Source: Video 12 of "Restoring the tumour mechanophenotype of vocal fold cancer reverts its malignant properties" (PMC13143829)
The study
The authors compare cell lines derived from patients with early (T1, vocal fold still mobile) and advanced (T3, vocal fold fixed) vocal fold squamous cell carcinoma, and ask how the matrix, its stiffness and mechanical stimulation affect the cells' behaviour.

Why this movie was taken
It is one of a set of proliferation movies of T1 and T3 cells on substrates of different stiffness (soft 0.5 kPa hydrogel, 50 kPa hydrogel, plastic) with two coatings. This one shows T3 cells (UT-SCC-103, human) seeded sparsely as single cells on plastic, the most rigid substrate, coated with Matrigel (mainly laminin and collagen IV). No drug treatment is mentioned. Single panel, label-free greyscale transmitted-light images with no fluorescent marker. Incucyte ZOOM, ×10, one image every 2 h for 116 h according to the caption (the methods give 96 h for this assay); medium changed every second day. The file repeats frames: about 58 are distinct. No clock or scale bar is seen in the first and last frames.

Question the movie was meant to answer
How do the number of T3 cells, the area they cover and their shape change over time on this substrate?

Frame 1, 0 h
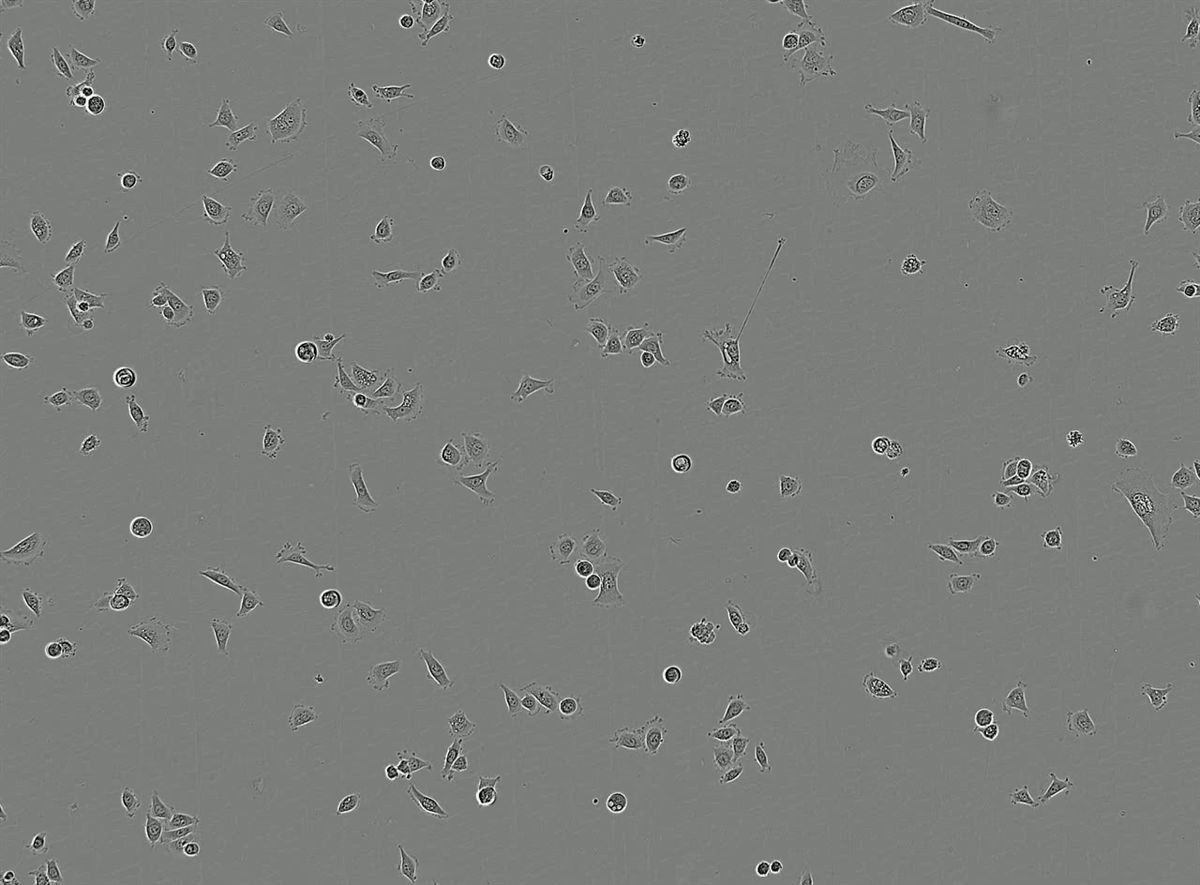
These are human squamous carcinoma cells from an advanced, fixed vocal fold tumour, epithelial cells that have lost normal growth restraint. In other cells, α6β1 integrin is a main receptor for laminin-111, the laminin of Matrigel-type matrix (PMC5343747), while α1β1 and α2β1 bind collagen IV. On rigid plastic, actomyosin can pull hard against these anchors, which typically strengthens focal adhesions, spreads the cell and favours cell-cycle entry through FAK and YAP signalling. The coating thus offers basement-membrane ligands on a support far stiffer than tissue, and the experiment asks how quickly the cells multiply, cover the surface and change shape there.

The population is now sparse but largely attached, covering less than a fifth of the surface. Many cells have already spread into polygons or spindles with ruffled or pointed edges, so adhesion and traction are under way. One cell trails a very long, thin process, probably a tail that has stayed anchored, and a few are unusually large and flat. Bright, round cells remain among them; they may be late attachers, mitotic or dying, and a single frame cannot separate these. Some knobbly, granular cells are probably blebbing or unhealthy after seeding. Small groups already touch, either from incomplete dissociation, early meeting or division. Most of the substrate is free, so space should not yet limit growth.

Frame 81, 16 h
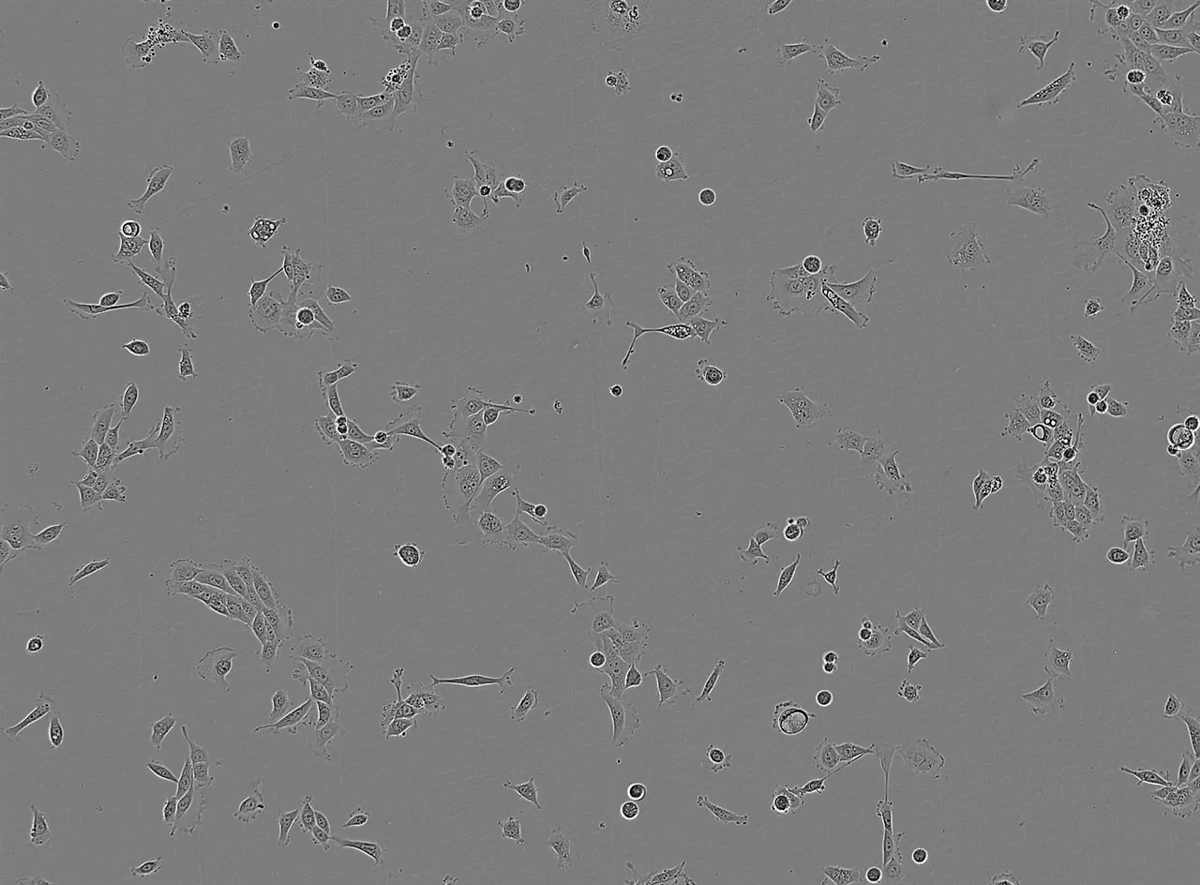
The carcinoma cells are shifting from mostly single cells to cohesive groups, and they get there largely by moving. Cells rearrange so much that most cannot be matched across the interval, while cell number seems to rise only modestly, so division alone is unlikely to explain chains and islands of ten or more cells. Motile cells probably meet and stick through cadherin junctions, with division adding members.

One crescent-shaped group occupies ground that was nearly empty midway through the interval, so it probably travelled there as a unit. Its convex edge is broad and ruffled and its concave edge smooth, suggesting Rac-driven protrusion in front and actomyosin contraction behind. Elsewhere, thin tethers between cells suggest adhesions that release slowly under traction.

Paired round cells are probably recent divisions, though dying cells can look similar. Several cells contain large vacuoles, and one group carries a heavily vesiculated mass, suggesting stress, death or engulfment. Ample free substrate remains.

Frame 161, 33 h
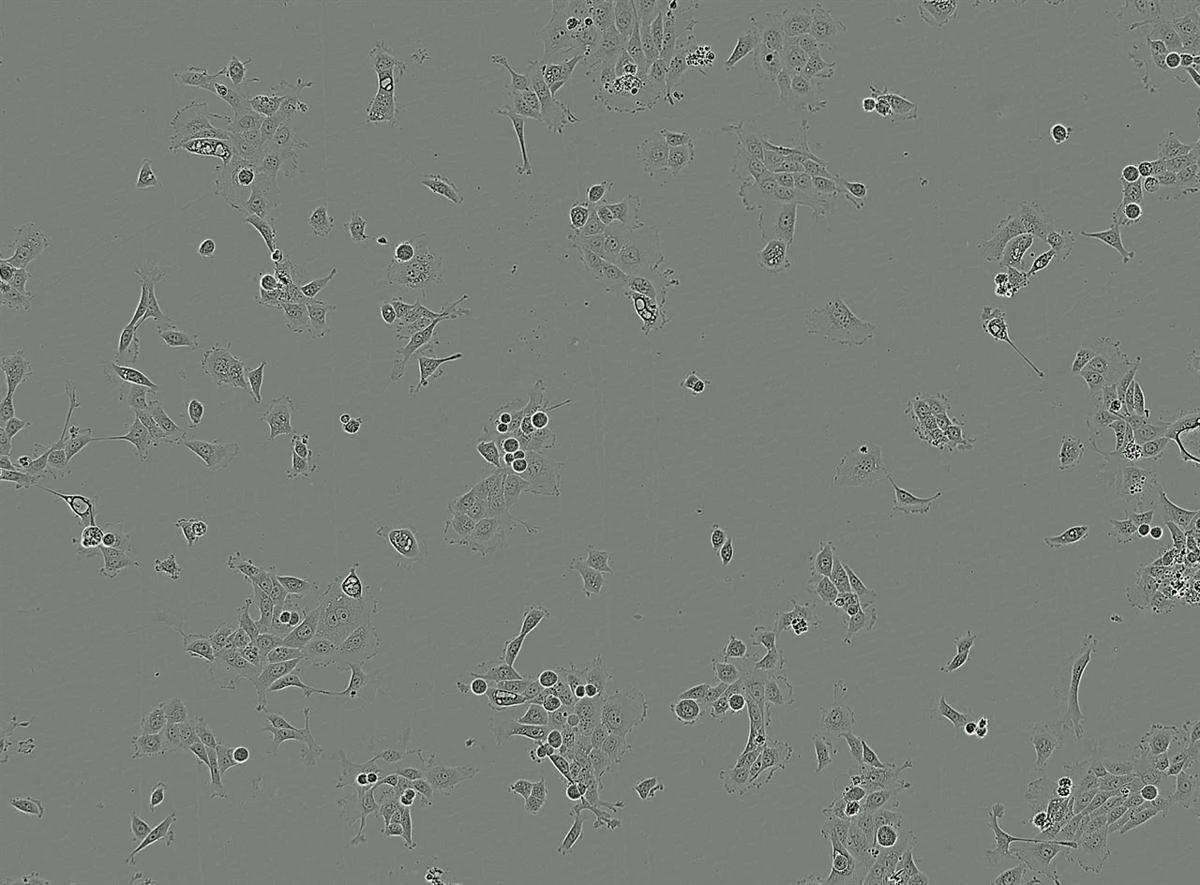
The carcinoma cells are consolidating into larger islands, but their cohesion is still fluid. The earlier crescent stretched into a thin arc by 18 h and lost that form by 20 h, bunching into a compact group close by. Its members probably did not scatter: that group soon lies in a narrow lower central chain, which widens into a broad island, probably by both recruitment and division. Elsewhere chains of cells formed, stretched and split within hours, as expected if cadherin contacts compete with strong traction on the matrix. Shape is therefore shorter-lived than membership, at least in this group.

Cell number appears higher now. Round cells, often paired, recur singly and within islands, consistent with ongoing mitosis whose daughters partly stay attached, although some may be dying. Spindles with long tails persist, so motility has not given way to a settled epithelium.

A large vacuole has persisted and swollen since 16 h, from roughly 35 µm to about 60 µm across. From 20 h it sits inside one very broad, flat cell, so this one is probably intracellular, enlarged by fluid uptake or left from cell engulfment. The still-extensive free substrate, about two-thirds of the area, argues against crowding limiting growth.

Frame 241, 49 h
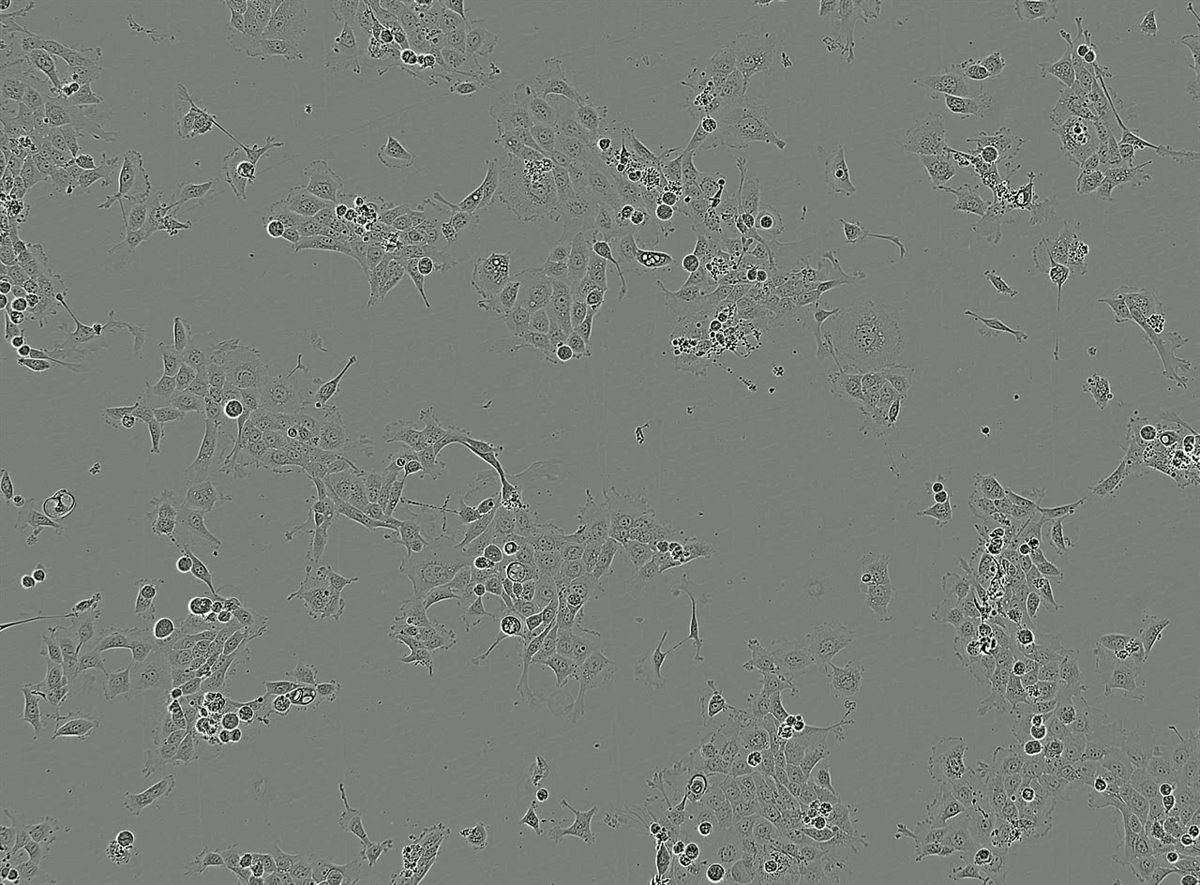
The carcinoma cells are now gaining ground as moving, merging collectives. The clearest is a band of cells in the lower right: over about eight hours it shifts toward the open middle of the field while a solitary flat cell ahead of it stays put, so this is real collective migration. Members probably crawl on integrin adhesions while cadherin contacts keep them together. Near the centre, separate groups have joined into a long, ragged network, still with stretched arcs and tails, so cohesion lasts longer than at 33 h but remains fluid.

Cell number has clearly risen. A cluster of round cells at the band's front at 46 h has largely dispersed by 49 h, as expected if many were mitotic and respread, although some may have died or detached.

Death probably accompanies this growth: granular, blebbed masses are more abundant within islands, and the moving band carries one along. Large open areas persist because cells gather rather than disperse evenly.

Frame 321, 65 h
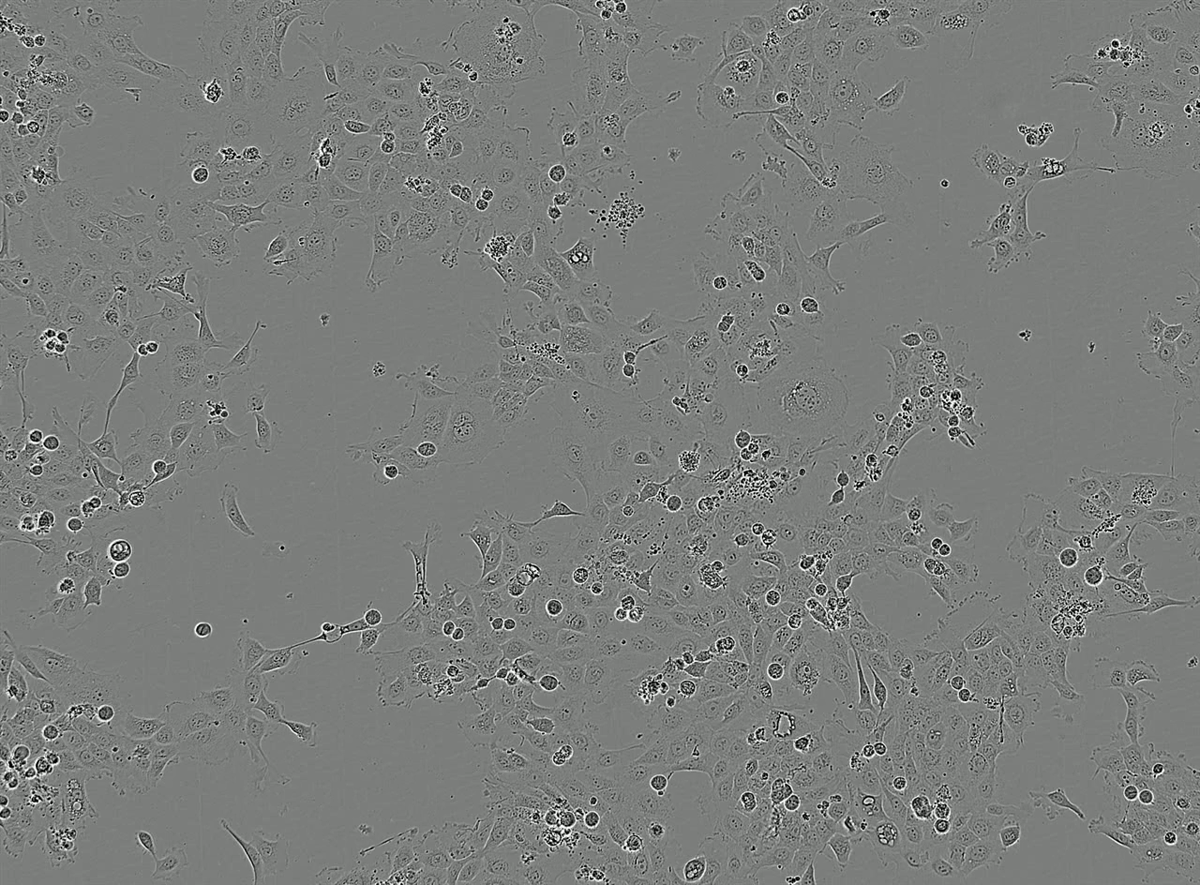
The carcinoma cells have turned separate groups into one large, continuous sheet, mainly by closing in on the open ground between them. The central island advances on a broad, ruffled front while the upper network moves down to meet it by about 57 h; by about 62 h both have joined the band on the right. The fronts merge rather than retreat on contact, so new cadherin junctions probably form quickly. Migration also redistributes cover: ground left of centre, occupied at 49 h, is now largely bare.

Cell number has risen clearly, and many round cells, some paired, sit within the sheet, so division probably continues despite crowding, although some may be dying. One very large, flat cell stays spread at every sampled time as the sheet surrounds it; it may be polyploid or senescent.

Granular masses, probably dead cells and fragments, travel with the upper group into the merged sheet, so death accompanies growth without stopping expansion.

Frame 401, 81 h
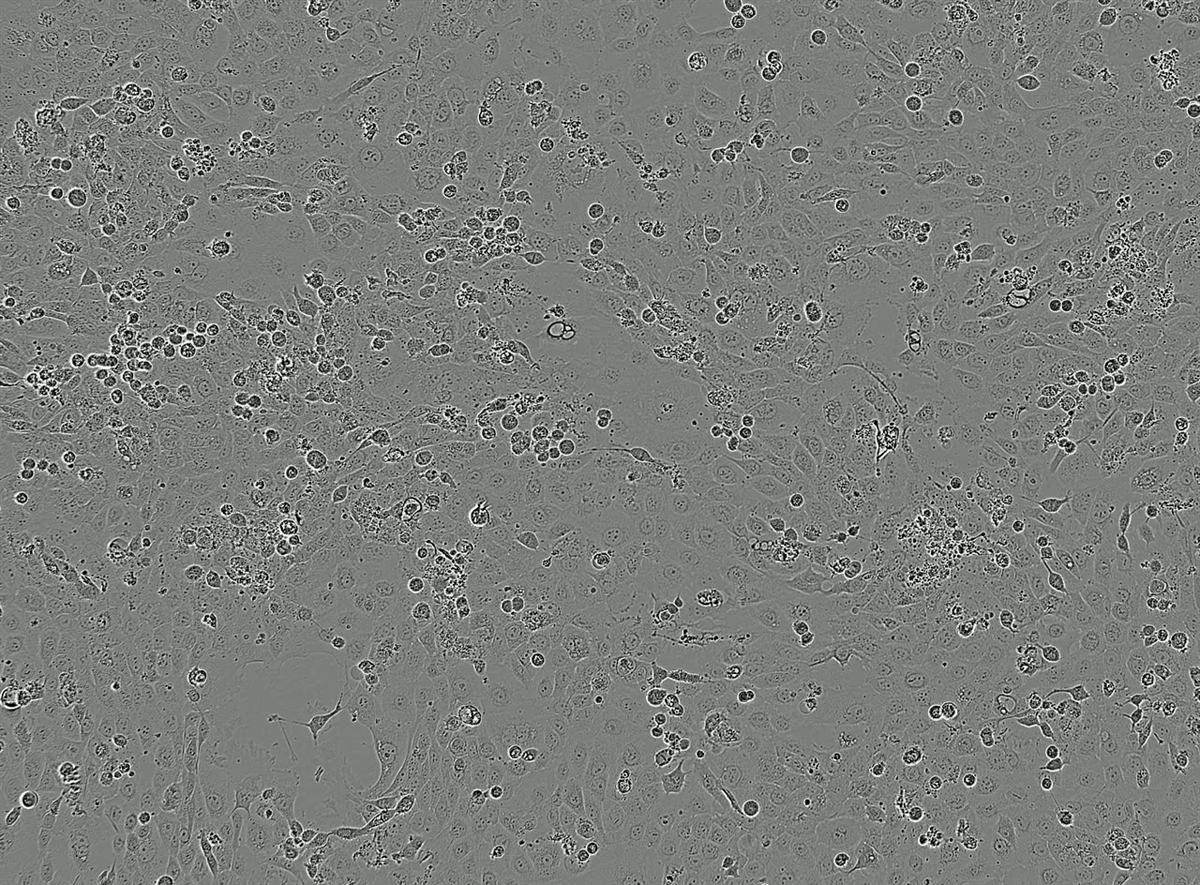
The carcinoma cells have nearly closed the monolayer, mostly in a late burst. Up to about 71 h the open ground left of centre stays wide, then fronts from several sides converge and cover most of it by 79 h. Cell number has clearly risen, but closure this fast needs migration and spreading too, probably including cells entering from outside the field.

The sheet also tears and heals. Stretched cells form a cable along its concave edge at 71 h, a gap opens beneath it by 73 h and widens by 76 h, then broad, flat cells fill it by 79 h. Traction probably briefly exceeded junction strength, so the continuity described at 65 h was not yet stable.

Most cells are now packed polygons, though small openings and spindles remain. Round cells have gathered into clusters, perhaps dividing, extruded or loosely held above the layer. Granular debris is more widespread, suggesting that death accompanies net growth.

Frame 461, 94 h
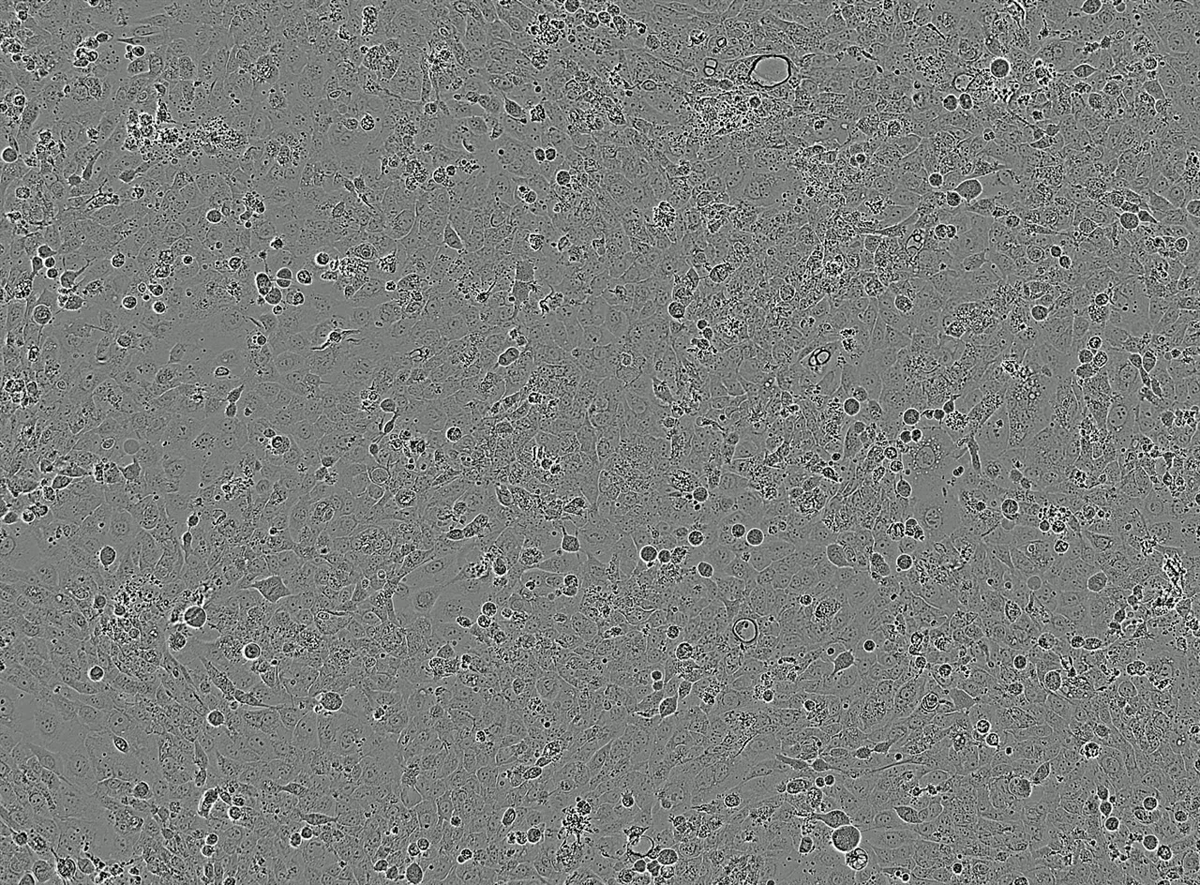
The carcinoma cells have closed the sheet, and the closed sheet now flows as a body. The last large opening, in the lower left, narrows to a thin wedge by 88 h and is gone by 90 h, probably filled by migration and spreading more than division. Cells then pack more tightly and number still appears to rise, although granular material now hides many borders.

The opening, a debris mass near the middle and a large vacuole that enters at the top by 88 h all travel toward the right edge at a similar pace, very roughly 35 µm/h if this is a full ×10 field. Fine marks on the plastic beneath stay put to within about 5 µm along that direction, so this is movement of cells over the plate and not stage drift. Traction and fluid junctions probably keep the crowded cells from jamming; in other work, vocal fold carcinoma cells flock persistently and depend on connexins for it (PMC12866692). Sliding of a weakly anchored layer could look the same.

The round-cell clusters of 81 h break up by about 88 h, leaving scattered singles and pairs; some may have respread, others drifted or died. Widespread granular debris suggests that death, perhaps with extrusion, increasingly offsets division.

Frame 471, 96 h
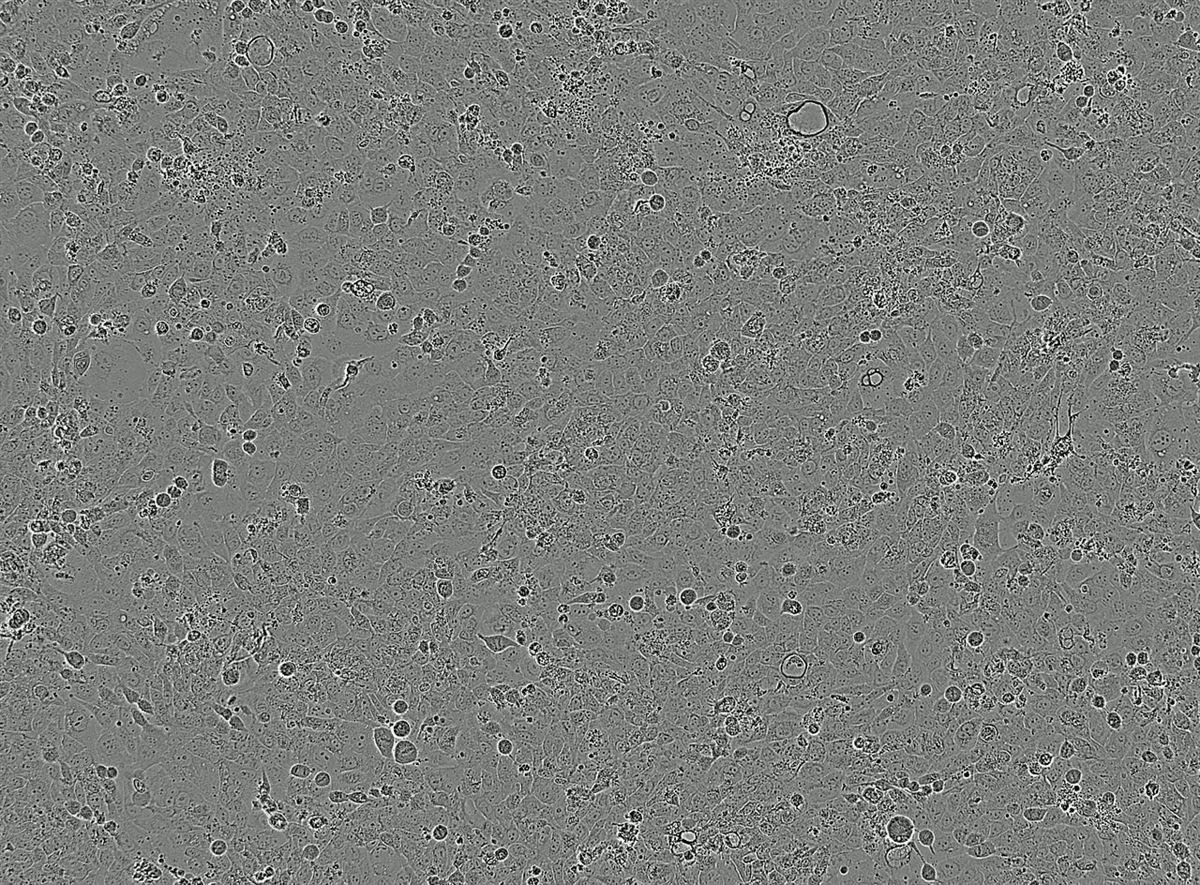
The carcinoma sheet stays essentially closed over these two hours, while flowing and shearing inside. Flat polygons fill most of the area, so no major tear is evident, and any change in cell number is too small to judge.

Three vacuole-bearing structures all advance with their surroundings, but by unequal amounts, and a spindle on the opposite side of the sheet moves less. Cells in the upper part slant downward as they go and gain less ground toward the right edge, whereas those near the lower edge run almost straight along and cover up to two or three times as much in that direction. Marks on the plastic hold their place along the flow, so the plate has not carried the cells; uneven crawling with weakly coupled junctions probably explains the differences and supports the flow seen at 94 h.

The large vacuole keeps nearly the same size, so it has neither burst nor drained. Round singles and pairs remain scattered, consistent with some continuing mitosis. Persistent granular debris, including a spiky mass with long processes that may be a retracting or dying cell, suggests continuing cell loss.

